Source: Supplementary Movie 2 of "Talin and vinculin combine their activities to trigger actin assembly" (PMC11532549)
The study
Talin and vinculin are actin-binding proteins of focal adhesions, and both are normally autoinhibited. The authors use purified mutants that associate constitutively and test what they do to actin, alone and together.

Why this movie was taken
It shows single actin filaments in vitro (purified proteins, no cells) by TIRF microscopy at 25 mM KCl; a companion movie uses 100 mM KCl. Four panels, left to right: 1 µM actin alone; actin with 2.5 µM TΔ1ΔAI; actin with 5 µM V1ab4; actin with both. TΔ1ΔAI is talin lacking its autoinhibitory region and with one vinculin-binding site exposed; V1ab4 is vinculin with point mutations that release its head-tail contacts. Only actin is labelled (5% Alexa488, shown in grey); talin and vinculin are not visible. The medium contains methylcellulose. The printed clock runs from 0 to 790 s over 80 frames, about 10 s apart. Scale bar 15 µm.

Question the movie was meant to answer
Do the talin and vinculin constructs, separately or together, change the number of actin filaments or the way they grow?

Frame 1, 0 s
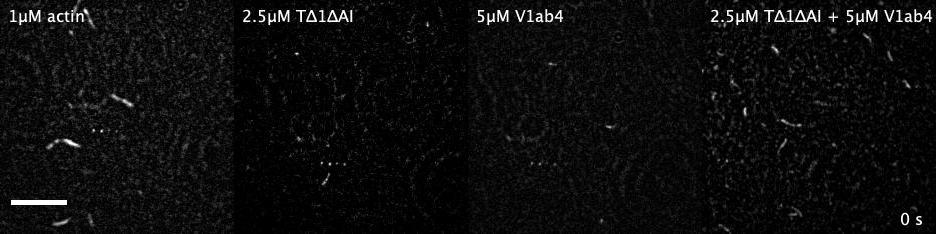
Purified actin monomers are assembling into filaments here, with no cell around them. Assembly has a slow step, in which a few monomers form an unstable nucleus, and a fast one, in which the nucleus elongates, mainly at its barbed end. Methylcellulose crowds the filaments down into the thin layer that TIRF illuminates. In cells, talin links integrins to actin and recruits vinculin, which also binds actin; both are normally folded shut. The mutants remove those locks, so the experiment asks whether either protein, or the complex they can form, creates new filaments, alters elongation, or bundles filaments. Low salt should favour charge-dependent binding to actin.

All four reactions are at an early, sparse stage. Actin alone already has a handful of filaments, the longest about 6–9 µm, so polymerization probably began some minutes before clock zero. The talin and vinculin reactions each hold only a few short filaments, while the combination has more, about ten, mostly short. That could be early nucleation, but differences in start time or landing at the surface could also explain it, so one frame cannot decide. The evenly spaced dots recur in several panels and are probably optical, so I do not count them as nuclei.

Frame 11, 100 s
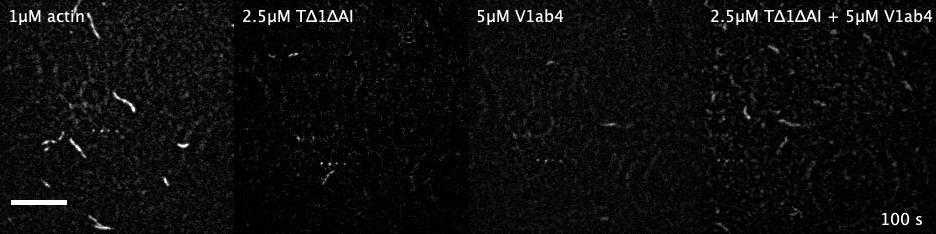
Actin alone is pulling ahead: its filaments elongate as monomers add to their ends, and more filaments enter the layer. The central filament goes from about 6 to 8 µm, roughly 7 subunits per second and plausible for 1 µM actin. It bends and straightens between frames, so it is probably held loosely by the methylcellulose. New short filaments appear to its right from about 40 s, either freshly nucleated or landing from solution. The arched filament resolves into two pieces, probably by breaking, though two overlapping filaments could have separated.

The other reactions elongate too, but more slowly. With talin, two of the few filaments each gain about 1 µm or slightly more. With vinculin, the faint central filament gains just under 1 µm, and no crop of new ones follows. In the combination, several established filaments extend by about 1 µm at one end while the other end stays put, and their number does not yet clearly rise. Their bodies hardly move, which could reflect binding by the proteins or simply sticking to the glass; talin's filaments also stay in place, so this is not special to the complex.

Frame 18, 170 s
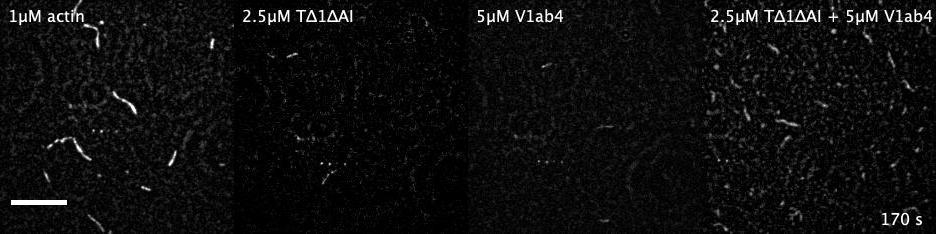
Actin alone is still elongating and adding filaments. One near the right edge of its field starts as a spot at about 110 s and is 2–3 µm long by 170 s. A neighbour goes from roughly 3 to 4 µm while swivelling, so it is not firmly stuck. Those gains are broadly what barbed-end addition at 1 µM would give. The two pieces I suggested had broken apart again form a nearly continuous line, so overlapping or abutting filaments now look as likely as breakage; annealing is possible too.

With talin, the filaments keep adding subunits slowly: the upper and lower ones each gain roughly 0.8 µm at one end. With vinculin, the central filament, though faint, gains about 1 µm. Both are near 4 subunits per second, about half the pace of actin alone.

The combination's established filaments hold their positions and extend slowly from one end. More short specks appear around them, and a few persist in place and become 1–2 µm filaments. The complex may be nucleating or capturing very short filaments that then elongate poorly, but background contrast also rose, so the increase is still tentative.

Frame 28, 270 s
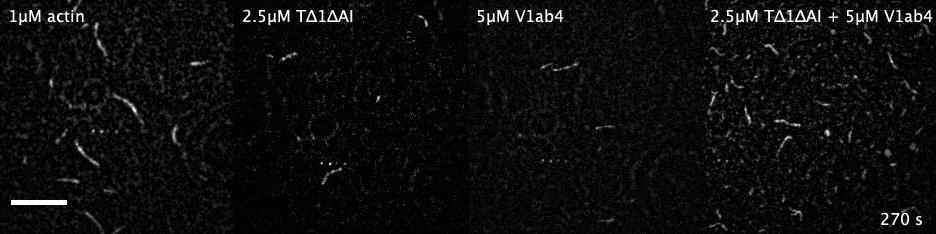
Actin alone keeps elongating at a healthy barbed-end rate: the central filament goes from about 9 to 11.5 µm, roughly 9–10 subunits per second. By about 200–220 s the left arm of the arch has come away and moved off while the right arm stays, so they are now separate filaments, though this cannot show whether they were ever one.

With talin, the lower filament gains about 1.5 µm, the upper one about as much, and the spot at the top edge has grown from one end into a curved filament of about 3 µm. A new short filament also starts as a spot near 180–200 s. With vinculin, a filament of about 6 µm appears beside the upper one between 210 and 220 s. That is far too fast for elongation, so a preformed filament probably settled into the layer.

The combination now holds roughly twice as many filaments as at the start. Most newcomers begin as spots and lengthen slowly where they lie, as local nucleation or capture of very short filaments would give. The hooked filament is an old one whose growing tip has begun to curve. A straight filament of about 7 µm fills in between 250 and 270 s, so capture from solution contributes too. Compact bright spots from about 210 s could be clustered actin or aggregates.

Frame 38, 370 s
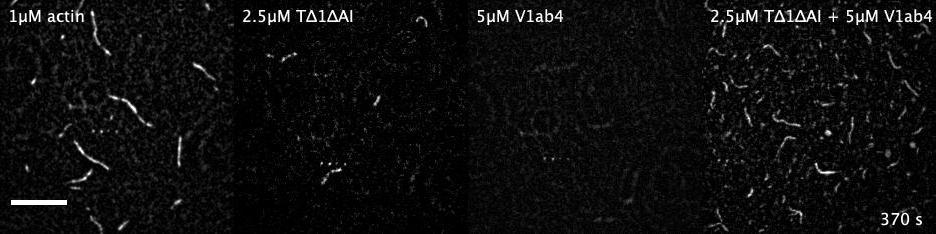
Actin alone is in steady elongation. The central filament, the one below it and the one to their right each gain roughly 2–3 µm in 100 s, or about 8–11 subunits per second, as expected for free barbed ends at 1 µM. A short filament swings against its neighbour around 320 s and then slides past, so contact alone did not join them.

With talin, growth continues at about half that pace: the newest filament gains about 1 µm and the curved one at the top edge extends further round its arc. With vinculin, all the filaments fade together near 360–370 s; a shift in focus or illumination, or bleaching, is more likely than simultaneous disassembly. Before that, the lowest one gained about 1 µm.

The combination now holds clearly more filaments than actin alone, mostly short and held in place, and the older ones still extend slowly at one end, so number has risen while elongation is slowed rather than stopped. However, one bright filament shows 3 µm at 310–330 s, 5 µm at 340 s and 7 µm at 350 s. That is too fast for growth, so it probably settled into the layer piece by piece, and capture from solution contributes alongside any nucleation.

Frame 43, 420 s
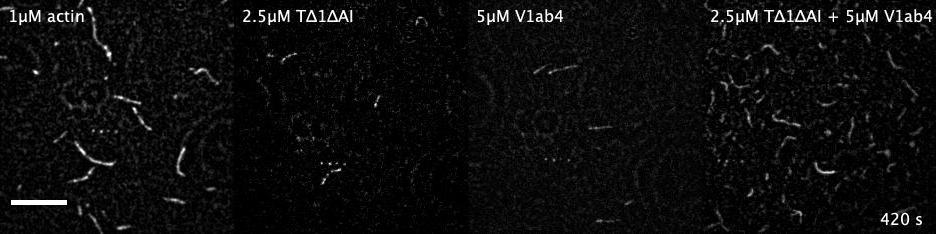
Thermal bending appears to be breaking a filament in the actin-alone reaction. The central filament, about 15 µm long and continuous at 370 s, is already stepped and gapped near its middle at 380 s, and the two pieces of roughly 7–8 µm each have drifted further apart by 420 s. The pieces add up to the original length, which favours breakage, although two abutting filaments that drifted apart would look similar. If it broke, the new barbed end can elongate, so filament number can rise without nucleation. Neighbouring filaments bend and swivel, and the one below lengthens slightly.

With vinculin, the faded filaments return by 390 s in the same places, so they had not disassembled and the fading was probably optical. They remain few. Talin's filaments gain at most about half a micrometre, as their slow pace predicts for 50 s.

In the combination, established filaments keep their positions and curves, unlike those in actin alone, consistent with anchoring. Slow growth of 2–3 subunits per second would add only 0.3–0.4 µm here. The whole field dims late, so fewer visible specks need not mean filament loss.

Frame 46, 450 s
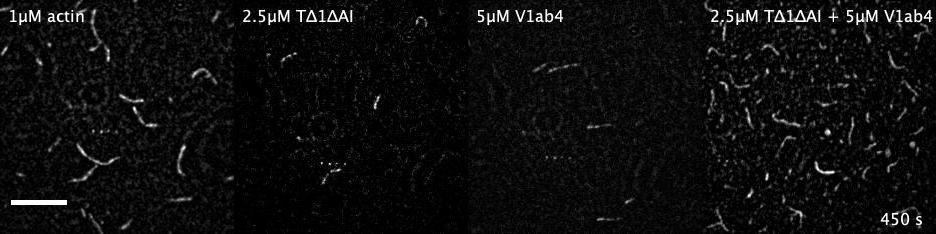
Filaments with both talin and vinculin stay in place and lengthen too slowly for 30 s to show it. In the combination, the hooked filament and the brightest curved one keep the same shape and nearly the same end positions. Free ends growing as in actin alone would have added roughly 0.7 µm, which should be visible; the hooked filament's own pace since the start, about 2 subunits per second, would add only 0.2 µm. Slowed addition at the growing end therefore fits better than a permanent cap. Less available monomer could also slow growth if many filaments share it, but the talin and vinculin reactions grow slowly too with few filaments to share it. The short specks that dimmed are back in the same places, so those filaments were not lost. The compact round body, present since about 210 s, dims and recovers with the rest of the field at 410–430 s, so it did not newly arrive.

In actin alone, the two pieces of the central filament now swivel and bend independently, so they are truly separate. A short filament near the bottom gains perhaps 1 µm. The few talin and vinculin filaments change by no more than their slow pace predicts.

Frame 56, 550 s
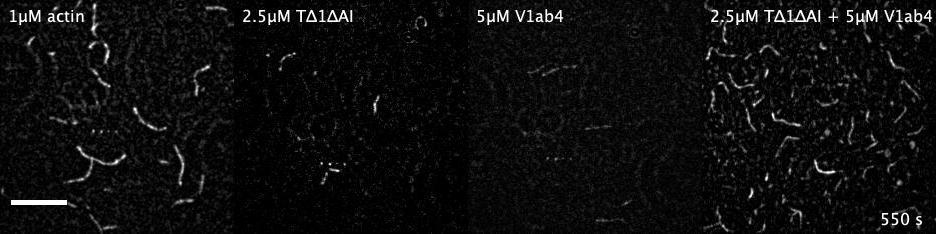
Free filament ends in actin alone keep elongating: the lower half of the former central filament and the filament to its right each gain about 2 µm, close to 8 subunits per second, so the rate has held since the start. The two central pieces drift end to end and look continuous at 500 s, but a gap reopens by 520 s and the upper piece moves away, so they met without stably annealing. Likewise, the filament touching the curved one resembles a branch until it separates at 530 s, then touches again. This is contact, as expected with no branching factor present.

In the combination, the hooked filament and many others remain in place, still consistent with crosslinking or surface anchoring. Their growing tips nevertheless advance by roughly half a micrometre to 1 µm, and new length stays where it is laid down, so bends accumulate. Elongation is therefore slow rather than blocked.

Talin alone and vinculin alone remain sparse but grow: one talin filament lengthens by about 1 µm, the curved one at the top edge continues round towards a closed loop, and the two parallel upper filaments with vinculin each extend by about 1 µm at the same-side end.

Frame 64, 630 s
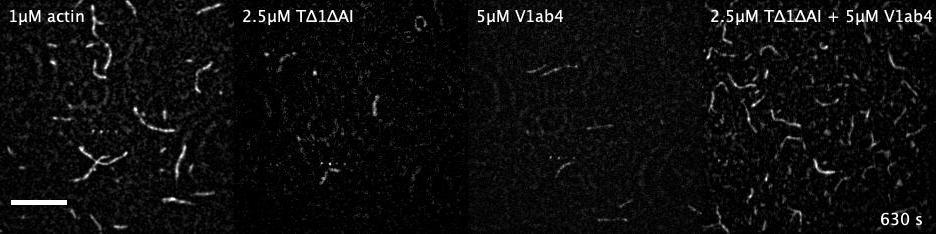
Filaments in actin alone still slide over one another and probably break again. The filament that looked like a branch on the curved one now projects about 2 µm beyond it, forming a crossing, which supports contact rather than branching; sliding and end growth both probably contribute. The filament to the right lengthens from roughly 10 to 12 µm by 600 s, when its lower end touches a neighbour. By 620 s it is about 9 µm, and a short stub lies on that neighbour. Breakage near the end fits best, because depolymerization would be too slow, though two abutting filaments could have separated. Short filaments appear and shift between frames, so they are mobile, whether newly nucleated or fragments.

With vinculin, a filament of about 6 µm appears between 560 and 570 s and stays, too fast for growth, so it probably settled from solution. With talin, slow elongation continues: two filaments gain almost 1 µm each, and the curved one's tip nearly completes a ring.

The combination's hooked filament and most neighbours hold position while their tips creep forward by about half a micrometre, so they remain restrained while those in actin alone move.

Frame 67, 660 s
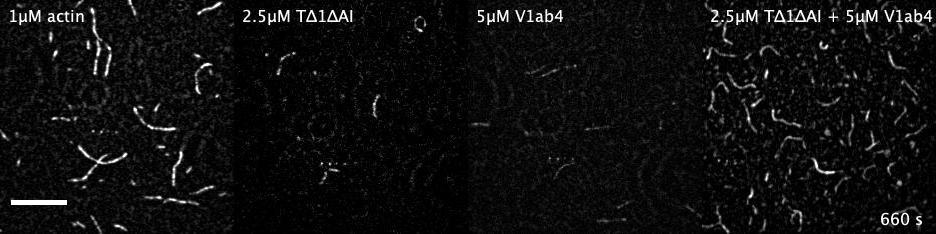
Filaments in actin alone keep meeting by diffusion, and these contacts change apparent length faster than growth can. The hooked filament, 6–7 µm long, unbends and swings alongside its neighbour by 650 s. By 660 s it appears to run on into the filament above, a gain of 2–3 µm in 10 s, whereas earlier growth rates predict about 0.3 µm. The lowest horizontal filament similarly goes from about 10 to 14 µm in one step. Abutting or overlapping filaments are therefore likelier than elongation. End-to-end annealing is possible, but the earlier central pieces met and parted again, so it needs persistence to be credible. Short filaments of about 2 µm swivel freely, as loosely confined ones should.

With vinculin, a filament of about 4 µm enters at the edge of the field between 640 and 650 s and remains, so it drifted or settled in. Talin's filaments do not clearly change.

In the combination, the hooked filament and its many neighbours keep their shapes and positions, so restraint persists with little elongation.

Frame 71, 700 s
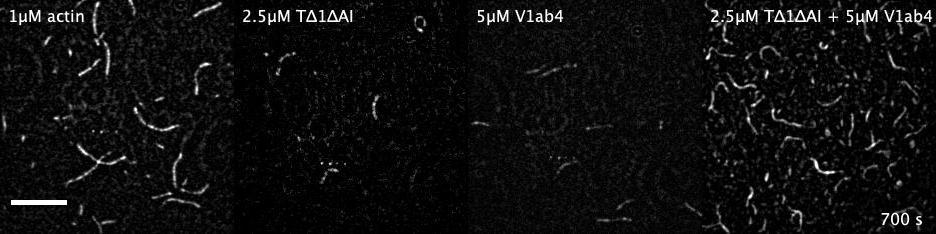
Filaments in actin alone meet without lasting attachment, as expected without a crosslinker. The roughly 6–7 µm filament that seemed to run into the one above at 660 s leans its upper end against its neighbour by 670 s, then separates by 680 s and swings several micrometres away with its length largely unchanged. The apparent join was therefore contact, not stable annealing. Likewise, the lowest 14 µm "filament" resolves into two that cross or slide past each other, so its sudden gain was overlap.

Real elongation is slower. The curved filament, the lower half of the one that broke near 380 s, has gone from about 8 to 14.7 µm since then, a steady 8 subunits per second. Its right end advances while its left end stays put, so the right end is probably its barbed end. Short filaments near it rotate freely.

In the combination, most filaments keep their places and shapes through a brief blur at 680 s, so restraint persists, by crosslinking or surface anchoring. Talin alone and vinculin alone remain sparse; at their pace of roughly 3–4 subunits per second, 40 s adds only 0.3–0.4 µm, so no clear change is expected.

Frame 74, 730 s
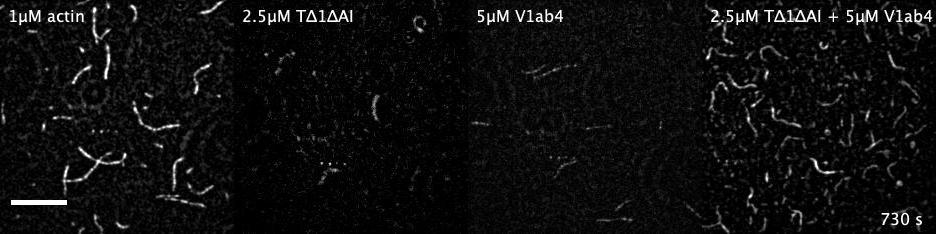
Actin alone gains a filament faster than any end could grow. Between 710 and 720 s, a filament about 7 µm long appears across the lower end of one of the crossing filaments and stays through 730 s. Ten seconds of the earlier growth would add only about 0.2 µm, so it probably settled or diffused in already formed. The T it makes is best read as contact, since no branching factor was added. By 730 s a short piece also lies across that pair's right end, probably a mobile fragment. The two lowest filaments shift from separate to crossing, then lie closely side by side.

The curved filament flexes, which hides its growth if only the right end's position is followed. Its length along the curve still rises, from about 14.7 to between 15 and 16 µm, in line with the steady rate of about 8 subunits per second.

In the combination, the numerous filaments keep their positions through a brief softening at 710 s, again showing restraint; their slow elongation would not show in 30 s. Talin alone and vinculin alone remain sparse, with filaments still in place.

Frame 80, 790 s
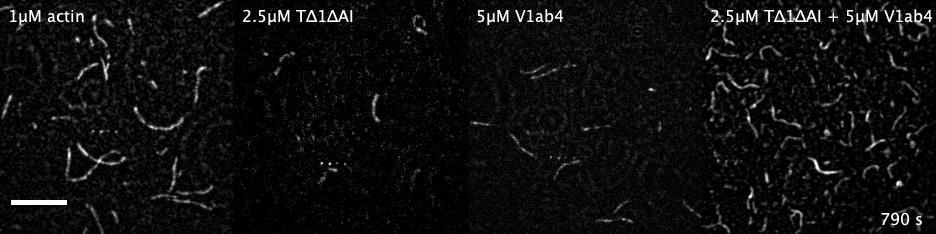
Ends in actin alone are still elongating in the last minute. The thinner crossing filament's free arm lengthens by roughly 2 µm over 60 s while its opposite end and the crossing stay nearly fixed, which favours growth over sliding, so this is probably its barbed end. The curved filament smooths into an arc and lengthens from about 16 to 17 µm. The T becomes a corner as the two filaments shift, which supports contact rather than branching. Near the top, a filament of about 10 µm, continuous at 740 s, shows a gap by 750 s, and its lower 5–6 µm then shifts aside, so it probably broke, though two abutting filaments could have parted.

With vinculin, a filament of about 8 µm appears between 750 and 760 s and stays, so it settled preformed. Talin alone remains sparse; its longest straight-lying filament, which began as a spot near 180 s, is now 7–8 µm.

The combination ends with many filaments, mostly short and in place, and several older ones have grown to 7–9 µm from one end. The movie supports more filaments, restrained movement and slow elongation when both proteins are present. It cannot fully separate nucleation from capture of very short filaments, or crosslinking from surface attachment.

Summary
Purified actin elongates by adding monomers, mainly at barbed ends, and its binding partners change both how fast it grows and how freely it moves. In actin alone, four filaments followed for minutes each grew at about 8 subunits per second, and the curved one held that rate from 420 to 790 s. They also bent, swivelled and crossed. One probably broke between 370 and 380 s, others perhaps near 610–620 and 740–750 s, and several apparent joins or branches later separated. Talin and vinculin alone stayed sparse, but their filaments elongated throughout from one end: about 4 subunits per second with talin and 3–4 with vinculin. Other filaments settled in preformed, notably with vinculin at 220, 570, 650 and 760 s. The combination began with about ten short filaments, clearly exceeded actin alone by 370 s and ended with several dozen. These stayed in place but were not static: the established ones grew steadily from one end at 2–3 subunits per second.

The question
Largely answered for what happens, less for why. Together, the constructs raise the number of filaments: a counting routine finds about 8 at 0 s and 30–40 at 790 s, against about 15 at the end in actin alone. Most of the later arrivals in the combination start as spots and lengthen slowly where they lie; only two clearly arrive long, at 250–270 and 310–350 s. This favours nucleation by the complex, though capture of very short filaments would look alike. A talin lacking its second actin-binding domain, in a companion 25 mM movie, also gives many filaments with vinculin, so that domain is not needed. Individually, neither protein raises the number here. Each slows growth to about half, and both together to about a third. Monomer depletion cannot explain this where filaments are few, and in the combination growth is slow from the start. V1ab4 inhibits barbed-end elongation and nucleates little by itself in other work (PMC12757075), and proteins that tether filament sides can also change growth rate (PMC4375888). One field per condition and unlabelled talin and vinculin prevent a firm mechanism.

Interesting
1. Filaments in the combination keep every bend that their growing tip lays down, such as the hook that forms as one tip advances from 0 to 650 s, while those in actin alone swivel. Filaments with talin alone or vinculin alone also keep the non-growing end fixed, and vinculin's do so in the companion 25 mM movie, so each protein may tether actin without the other. The restraint is clear; its cause is uncertain. Labelled proteins, better-passivated glass and an actin-binding-deficient vinculin would separate tethering from sticking.

2. With talin, a filament at the top edge grows from a spot at 0 s, through an open arch at 450 s, into a closed loop 3–4 µm across by about 640 s; its tip then continues past its own base. Actin's persistence length is roughly 10 µm, so something probably holds each new stretch to the surface as the tip curves, perhaps talin. Confidence is low, from one example; methylcellulose or sticking could do it. Count loops across talin doses and without methylcellulose.

3. With vinculin, two upper filaments grow nearly parallel, with tips advancing the same way, but they lie about 1.5–2 µm apart, so they are not bundled. In the companion 100 mM movie, by contrast, vinculin's filaments come together into visibly brighter strands by 790 s. Bundling may need longer, more mobile filaments rather than stronger charge-dependent binding; that is a guess. Vary salt while matching filament length, with two-colour filaments and a bundling-deficient tail.

